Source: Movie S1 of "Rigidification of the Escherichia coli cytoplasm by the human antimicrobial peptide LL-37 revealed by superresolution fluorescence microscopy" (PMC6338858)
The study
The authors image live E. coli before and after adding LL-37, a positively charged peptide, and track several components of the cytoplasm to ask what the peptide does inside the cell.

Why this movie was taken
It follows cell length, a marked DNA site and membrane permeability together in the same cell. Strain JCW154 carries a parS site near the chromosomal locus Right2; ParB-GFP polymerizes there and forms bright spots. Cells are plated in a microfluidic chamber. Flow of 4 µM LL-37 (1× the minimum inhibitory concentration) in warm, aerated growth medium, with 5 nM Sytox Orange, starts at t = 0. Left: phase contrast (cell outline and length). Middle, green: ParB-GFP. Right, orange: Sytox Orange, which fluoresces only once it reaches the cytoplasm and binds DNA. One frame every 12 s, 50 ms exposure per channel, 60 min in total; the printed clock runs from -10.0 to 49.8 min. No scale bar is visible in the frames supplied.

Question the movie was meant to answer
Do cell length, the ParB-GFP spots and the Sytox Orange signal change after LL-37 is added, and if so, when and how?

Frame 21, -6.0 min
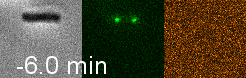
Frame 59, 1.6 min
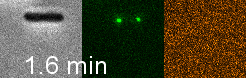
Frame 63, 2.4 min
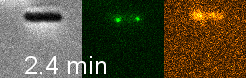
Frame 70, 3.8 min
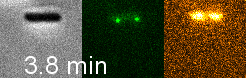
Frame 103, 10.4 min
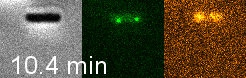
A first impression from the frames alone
ParB-GFP haze jumps within about one 12 s frame of membrane opening. Seen, with intensities from the notes: the haze is faint at 1.8 min, visible by 2.4 min, and rises by more than half at 2.0 min while the whole-cell signal rises by about a fifth. Shrinkage concentrates protein but does not raise total signal, and established GFP maturation takes minutes. Inference: a fast change in the protein's environment, such as pH or ions, or partial release of ParB from dense foci that relieves self-quenching, fits the step better. If so, the haze is an unplanned second reporter of membrane opening.

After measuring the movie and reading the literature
Green glow jumps as peptide opens one bacterium
In the one E. coli cell where membrane opening was tracked, a diffuse green glow jumped within a single 12-second frame as the dye first entered, and similar one-frame jumps occurred after peptide in two of three other cells, but the cause is untested.

The cause of this event cannot be settled from these movies: there is no GFP-free cell, no pH or redox sensor, the bright spots are clipped, and Movie S5 shows no dye channel. The event itself is real.

In Movie S1 the haze between the two ParB-GFP spots jumps at frame 61 (2.0 min), the first frame with detectable Sytox Orange. Whole-cell green rises about a fifth and haze by 85%, the largest sustained step in 300 frames. The haze is complete when Sytox is at 16% of plateau, and Sytox later dips while green climbs, so spillover is excluded. Shortening starts more than a minute earlier. The match to dye entry rests on this one cell.

In Movie S5 (8 uM) two of three cells jump in one frame, at 3.4 and 7.2 min, gaining 48% and 62%; the third ramps over about 3 min. So 3 of 4 cells step. Different times over a flat background exclude the lamp. That the S5 jumps mark membrane opening is inferred.

One observation speaks against a clean reporter of membrane opening: the ramping cell flashed 32% brighter for one frame 2.4 min before peptide, undershot and recovered without moving. This is one event in four cells.

Do the spots brighten too? In S1 they do not keep pace: the fit loses about 14%, and light just outside the cores is below the prediction for uniform brightening at three of four inner rings. In S5 the gain is proportional to prior brightness up to 100 units, as a GFP-wide change would give, then falls short in brighter pixels. I had called it a constant addition; that is withdrawn for S5.

Three causes therefore remain: new diffuse light such as oxidised flavins (about 35%), an environmental change in GFP with some focus loss (about 25%), and ParB release with dequenching (about 25%). Measured focus loss covers under a fifth of the S1 haze gain, which weakens release alone. Flavins are weakened by the narrow S1 filter and the signal's persistence.

The paper reports loci dissolving into 'wider, dimmer' regions at 8 uM (Fig. S7). Figs. 1, 2, S2, S7 and S11 plot no ParB-GFP intensity against time, and the passages read mention no such jump. Green flavin rises known in E. coli take hours. Ten title-and-abstract searches found no earlier report. Imaging the GFP-free parent strain would decide.

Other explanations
1. Change in pH, ions or other environment brightening GFP (about 25%, raised after). For: fast; the pre-peptide flash reverses; S5 gain is proportional up to 100 units. Against: x1.85 for all GFP is excluded near S1 foci; x1.21 is too high at 3 of 4 inner rings (140 vs 163, 66 vs 74, 114 vs 130; 54 vs 55 agrees) and too low outside (26.5 vs 22, 21.7 vs 17). It survives if foci lose some GFP at the same time.
2. Partial ParB-GFP release, with dequenching (about 25% as main cause; likely contributor at 8 uM). For: the paper reports loci dissolving; S1 foci fall about 14%; bright pixels fall short in S5. Against: the loss (about 1.0k) is under a fifth of the haze gain (about 5.5k); GFP dequenching is usually weak (general knowledge); a reversible pre-peptide flash is unexplained. Flux hidden in clipped cores is the main uncertainty.
3. Sytox spillover (<2%): green complete at 16% Sytox and later opposite to it.
4. Shrinkage (<3%): mask area 311 -> 313 px; total rises.
5. Lamp, focus, clipping or gamma (<5%): asynchronous cells, stable background, linear display. 
6. GFP maturation: too slow for the step (general knowledge), possible for the slow rise.

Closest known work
Nearest: PMC6338858 (source, opened): same movies and strain; reports loci dissolving at 2x MIC. Left as new: the one-frame rise in diffuse and total green, its presence at 4 uM, and its coincidence with dye entry (1 cell).
PMC5509375 (opened, passages read): same laboratory, LL-37 on E. coli. CellROX drops and resorufin rises abruptly at CM permeabilization. Same moment and abruptness, but added dyes; no GFP brightening in the passages read.
PMC6092379 (opened, passages read): green E. coli autofluorescence, mainly flavins, rises under bactericidal stress; over hours and needing new protein, unlike this step.
PMC8880245 (opened, passages read): defensin assay with periplasmic GFP, total constant before outer-membrane opening; different compartment.
PMC6297387 (abstract opening only, not opened): pHluorin senses bacteriocin damage in Listeria; the general idea that a fluorescent protein can report membrane damage is therefore known.
Ten searches found no report of this step; they match titles and abstracts only.

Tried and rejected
Rejected as main causes: spillover, lamp, focus, duplicate frames, nonlinearity, shrinkage. My first claim that the added light is a roughly constant addition was retested with null frames and a clip-aware prediction and withdrawn for S5: gain is proportional up to 100 units and falls short only in brighter pixels. In the flash the dimmest bin also fell short (1.27 vs 1.40 +/- 0.10), within about one SD. Uniform x1.85 brightening is rejected in S1; x1.21 with concurrent focus loss is not. Haze spike at S1 frame 258 is treated as a fit failure. Unexplained: the S1 haze decline from 10.1k to 4.8k before peptide, not repeated in S5.

